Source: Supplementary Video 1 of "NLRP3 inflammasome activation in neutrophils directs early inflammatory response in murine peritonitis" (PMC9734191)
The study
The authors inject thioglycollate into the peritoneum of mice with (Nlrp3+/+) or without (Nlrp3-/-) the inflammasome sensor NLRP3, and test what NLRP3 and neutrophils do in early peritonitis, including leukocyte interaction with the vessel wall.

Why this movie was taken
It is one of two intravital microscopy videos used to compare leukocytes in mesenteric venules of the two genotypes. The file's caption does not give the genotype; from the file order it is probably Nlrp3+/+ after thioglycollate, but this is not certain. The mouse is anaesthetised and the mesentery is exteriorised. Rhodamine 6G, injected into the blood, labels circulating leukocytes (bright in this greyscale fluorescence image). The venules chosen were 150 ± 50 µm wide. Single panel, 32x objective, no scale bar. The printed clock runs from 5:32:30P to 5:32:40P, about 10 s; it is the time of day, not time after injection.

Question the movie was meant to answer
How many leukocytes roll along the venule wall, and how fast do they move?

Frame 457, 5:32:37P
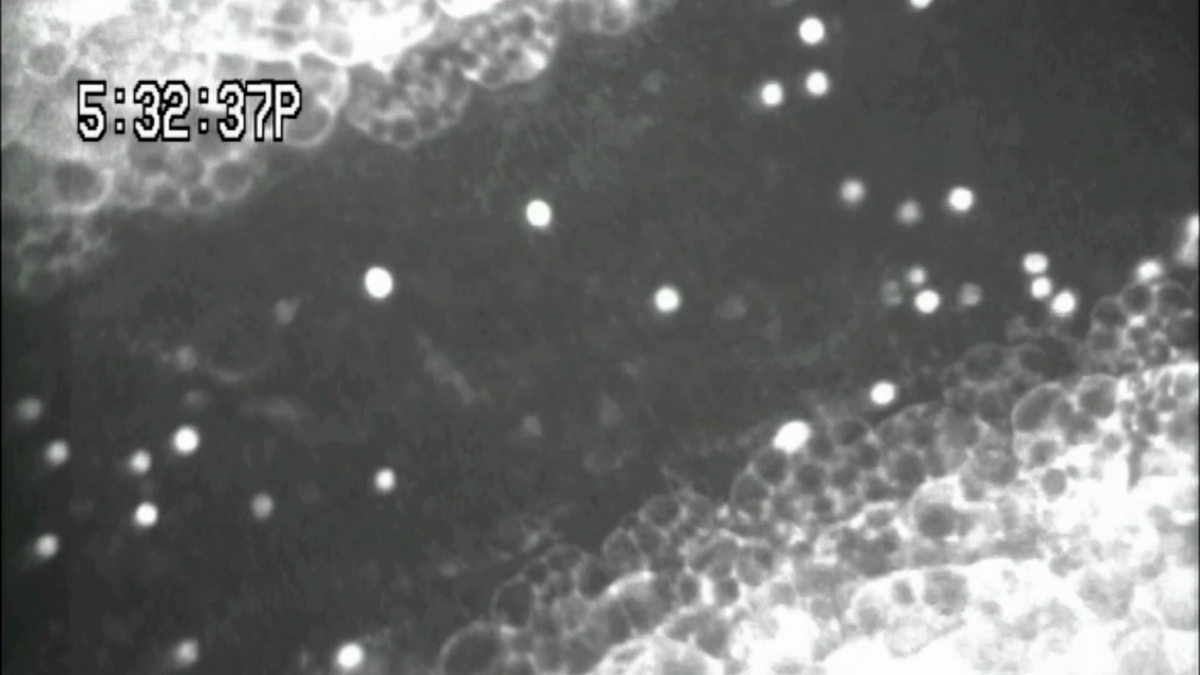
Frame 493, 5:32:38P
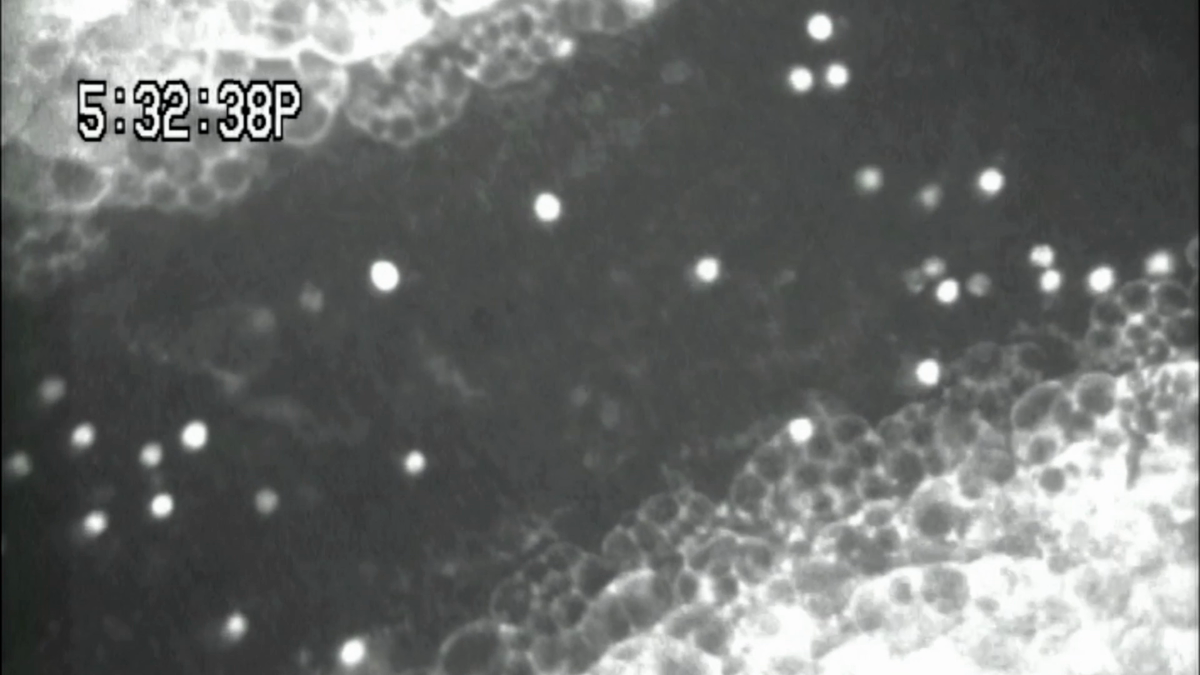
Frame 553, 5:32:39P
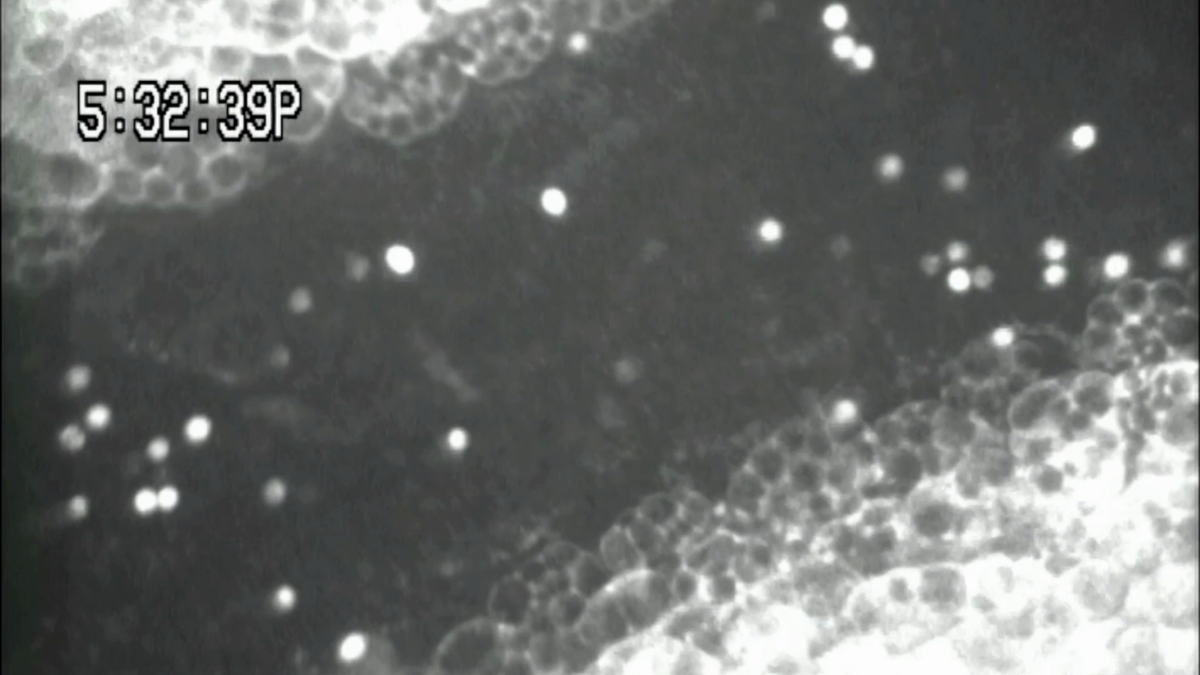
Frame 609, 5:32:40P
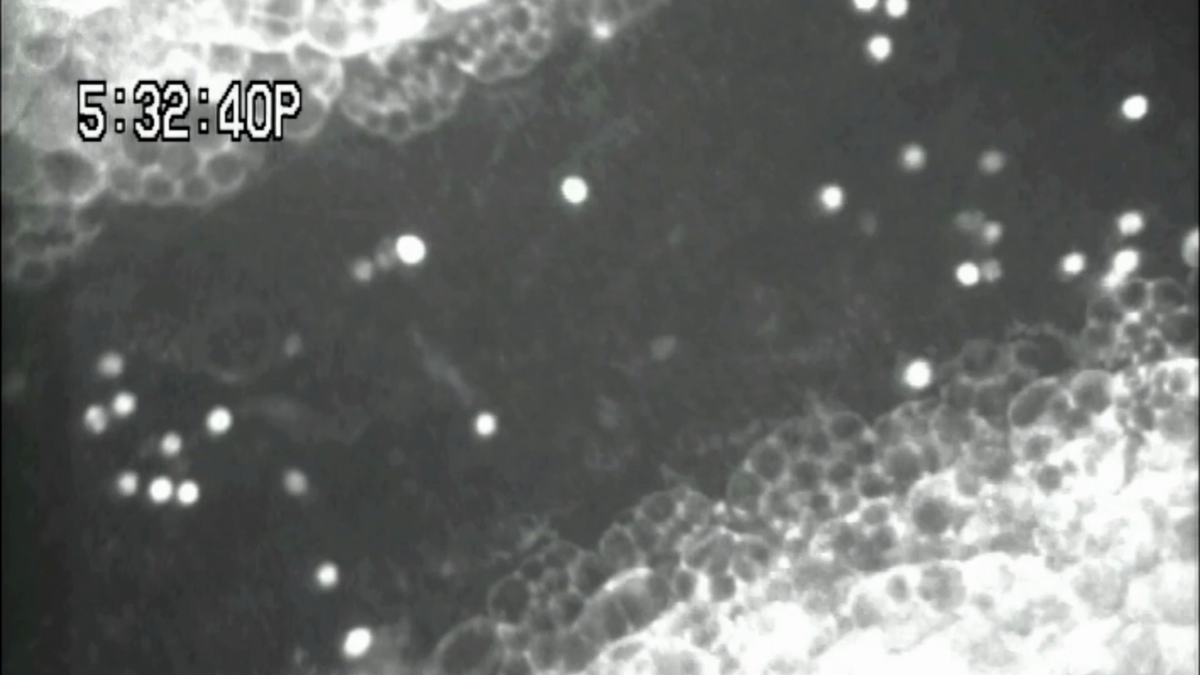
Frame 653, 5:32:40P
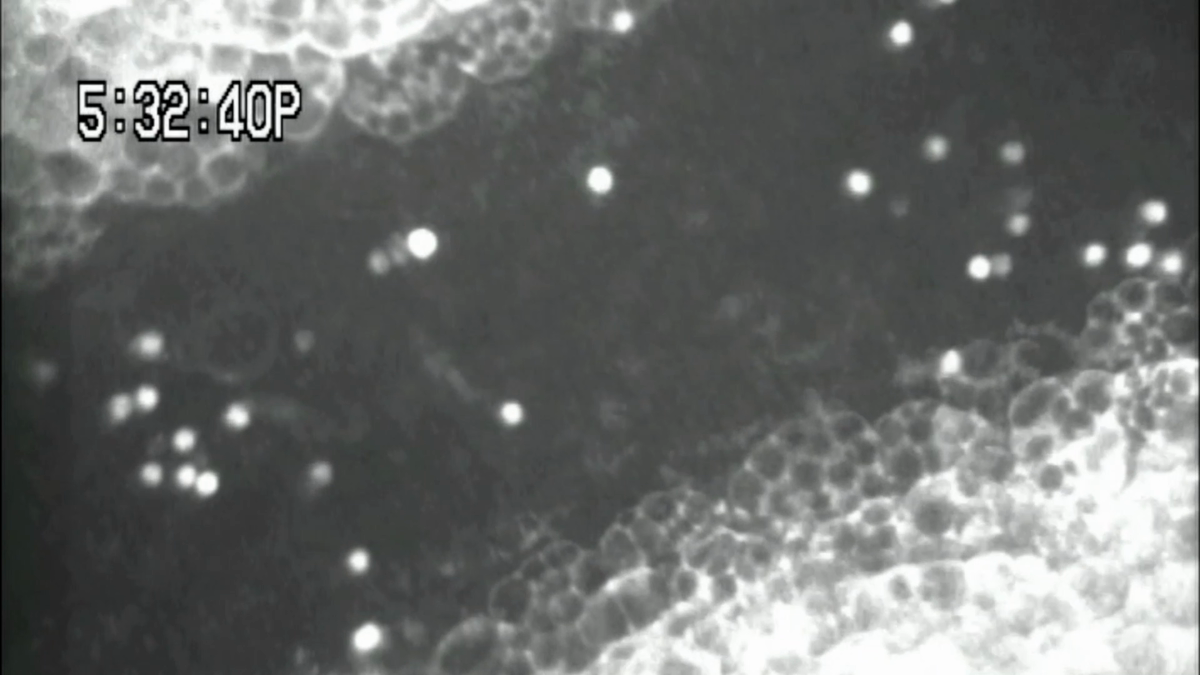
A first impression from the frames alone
A bright roller reaches a slow dim roller and keeps its pace for more than two seconds. Seen: the bright leukocyte closes on the slow dim cell ahead until their outlines touch (about frames 503-541). The pair then keeps an almost constant spacing of about one diameter to the last frame. Rough reading of the close-ups gives the bright cell about 1.3 diameters/s before contact and about 0.5 after, matching the dim cell. The small dim cell that had travelled beside the bright one moves ahead and leaves it. Nearby rollers recover from the shared slowing, but this pair stays slow. Known: leukocytes can bind each other through L-selectin and PSGL-1, and a slow cell can block a faster one in its lane. Inference: contact with a well-held cell may brake a roller by blocking, flow shielding or bonds. The notes read such contacts as simple catch-ups; this one ends in speed matching. The onset overlaps the shared slowing, and the dim cell could lie at another depth.

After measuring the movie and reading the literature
Rolling white cell catches another, then matches speed
In one inflamed mouse vein, a white blood cell rolling along the wall catches a slower one and then travels at its pace for about two seconds, but many cells slowed at that moment, including one that visibly touched no other bright cell, so contact as the cause is unproven.

What cannot be settled comes first: all the matching events fall within about one second of one movie, during a slowing shared by many cells, and no blocking or depth measurement exists. That contact caused the matching is therefore an inference.

The sighting is real. In this wild-type mesenteric venule four hours after thioglycollate (Figure 3A shows the same clip), bright cell B closes on dim cell D. Their spacing falls from 41 px at frame 465 to 23 at 537 and then stays at about 22-24 px, close to the sum of the two radii. B goes from 41 to 12 px/s, D is then at 12, and both end at about 20. S, which had travelled beside B, moves ahead and accelerates.

Against contact as the sole cause: B lost about half its speed while the outlines were still apart. Median speed fell from 36-39 to about 25 px/s as the lower wall began to shift. Cell Z, touching no other bright cell, fell from 51 to 7 and recovered only to 20 px/s.

For some part played by contact: X, far upstream, closed at 97 px/s on Y (8-20 px/s), stopped closing at 21-23 px, and both then moved at 16 px/s. Their spacing later opened to 31 px and closed again. V-U is similar, but its 29-36 px spacing may not be contact. Counted together, 3 of 4 trailing cells in contact (V included) dropped below 0.4 of their earlier speed, against 1 of 5 cells with no detected close neighbour. By hand, one-sided Fisher is about 0.17: suggestive, not significant.

Contact does not always brake. Cell p1 came up behind p2, was not slowed, pivoted round it at about 26 px for some 240 frames, then left. Either a loose bond or simple sliding would give that.

I put contact, most simply physical blocking or flow shielding, at about 55%, on top of the shared slowing. L-selectin and PSGL-1 are untested here.

The other movie has no comparable contact (0 of 1). The source paper gives counts and average speed only. The nearest opened paper, PMC5437312, describes neutrophils rolling as doublets and clusters and tethering to rolling neutrophils. What is left as new is only the tracked speed match after a catch-up in one wild-type venule, and the search was limited to openly licensed papers. It is an ordinary case of a known kind.

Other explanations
1. Shared slowing plus slow wall patch, no coupling (35%). For: Z falls as much as B; 4 of 10 isolated cells had windows of slowing to below 0.45 at some time in the movie (13 of 95 windows; a check, the 4 include D and S); D (11 px/s) and p1 (17 px/s) were slow on or near the same patch. Against: 3 of 5 isolated cells did not slow below 0.9 in the same window; p2 recovered to 38 and S to 49 px/s while B stayed at 13-20; two approaches stop at touching distance, about 800 px apart.
2. Selectin or other cell-cell bonds (a share of the contact case; about 10%). For: p1 and p2 stayed at about 26 px for some 240 frames while p1 pivoted round p2, then separated. Against: sliding round an obstacle looks the same; no tether seen; no antibody.
3. Different depths, contact only by projection (about 8%). For: D is dim and patchy. Against: discs do not interpenetrate over about 130 frames; X and Y are both bright. Not measurable here.
4. Tracking or tissue-motion artefact (under 3%): drift correction hardly changes the speeds.

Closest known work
PMC5437312 (opened): nearest. Intravital cremaster venules: most wild-type neutrophils roll singly; many with an L-selectin mutant roll as small unstable clusters, mostly doublets and triplets, dissolved by anti-L-selectin; it states that flowing neutrophils tether to and roll on neutrophils already rolling through L-selectin-PSGL-1. Same: cells rolling together in venules and parting. Differs, and all that is left as new: a frame-by-frame track of one roller catching another and then matching its speed (passages read only), in wild-type mesentery.
PMC3281875 (opened): local shear round an adherent neutrophil depends on a second cell's position. Differs: in vitro, tumour cell, adherent.
PMC5820395 (opened) and PMC4928115 (opened): L-selectin review; tethers and slings. Searching them for cell-cell terms gave nothing on contact braking.
PMC8089477 (abstract only): lung neutrophils slow and cluster; other vessel bed.
Older work on secondary capture and hydrodynamic pairing is recalled, not found in the open part: a lead only.

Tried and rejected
- Speed-fluctuation correlation as proof of coupling: B-D 0.83 after contact, but 0.81 before, and B also correlates 0.84 with distant p2 and with a; it does not discriminate.
- Along-flow spacing steadiness: 12 windows of touching pairs, median SD 2.47 px; none of them below 1.0 px; weak.
- Tissue drift as the cause of slowing: too small.
- Automated contact list (7 entries): includes side passes and brief or fragmentary tracks. Side passes such as 49-61 and 82-61 ended with similar speeds (35/33, 34/31) then parted; 77-81 slowed together from equal speeds (39/38 to 23/23), so it is no evidence of braking; p1 (52-64) went from 15 to 33 px/s and was not braked. I relied on visually checked pairs.
- B-S constant distance (about 28 px, frames 401-569): geometry of passing alongside.
- Checks failed and a check stopped early; redone in checks.

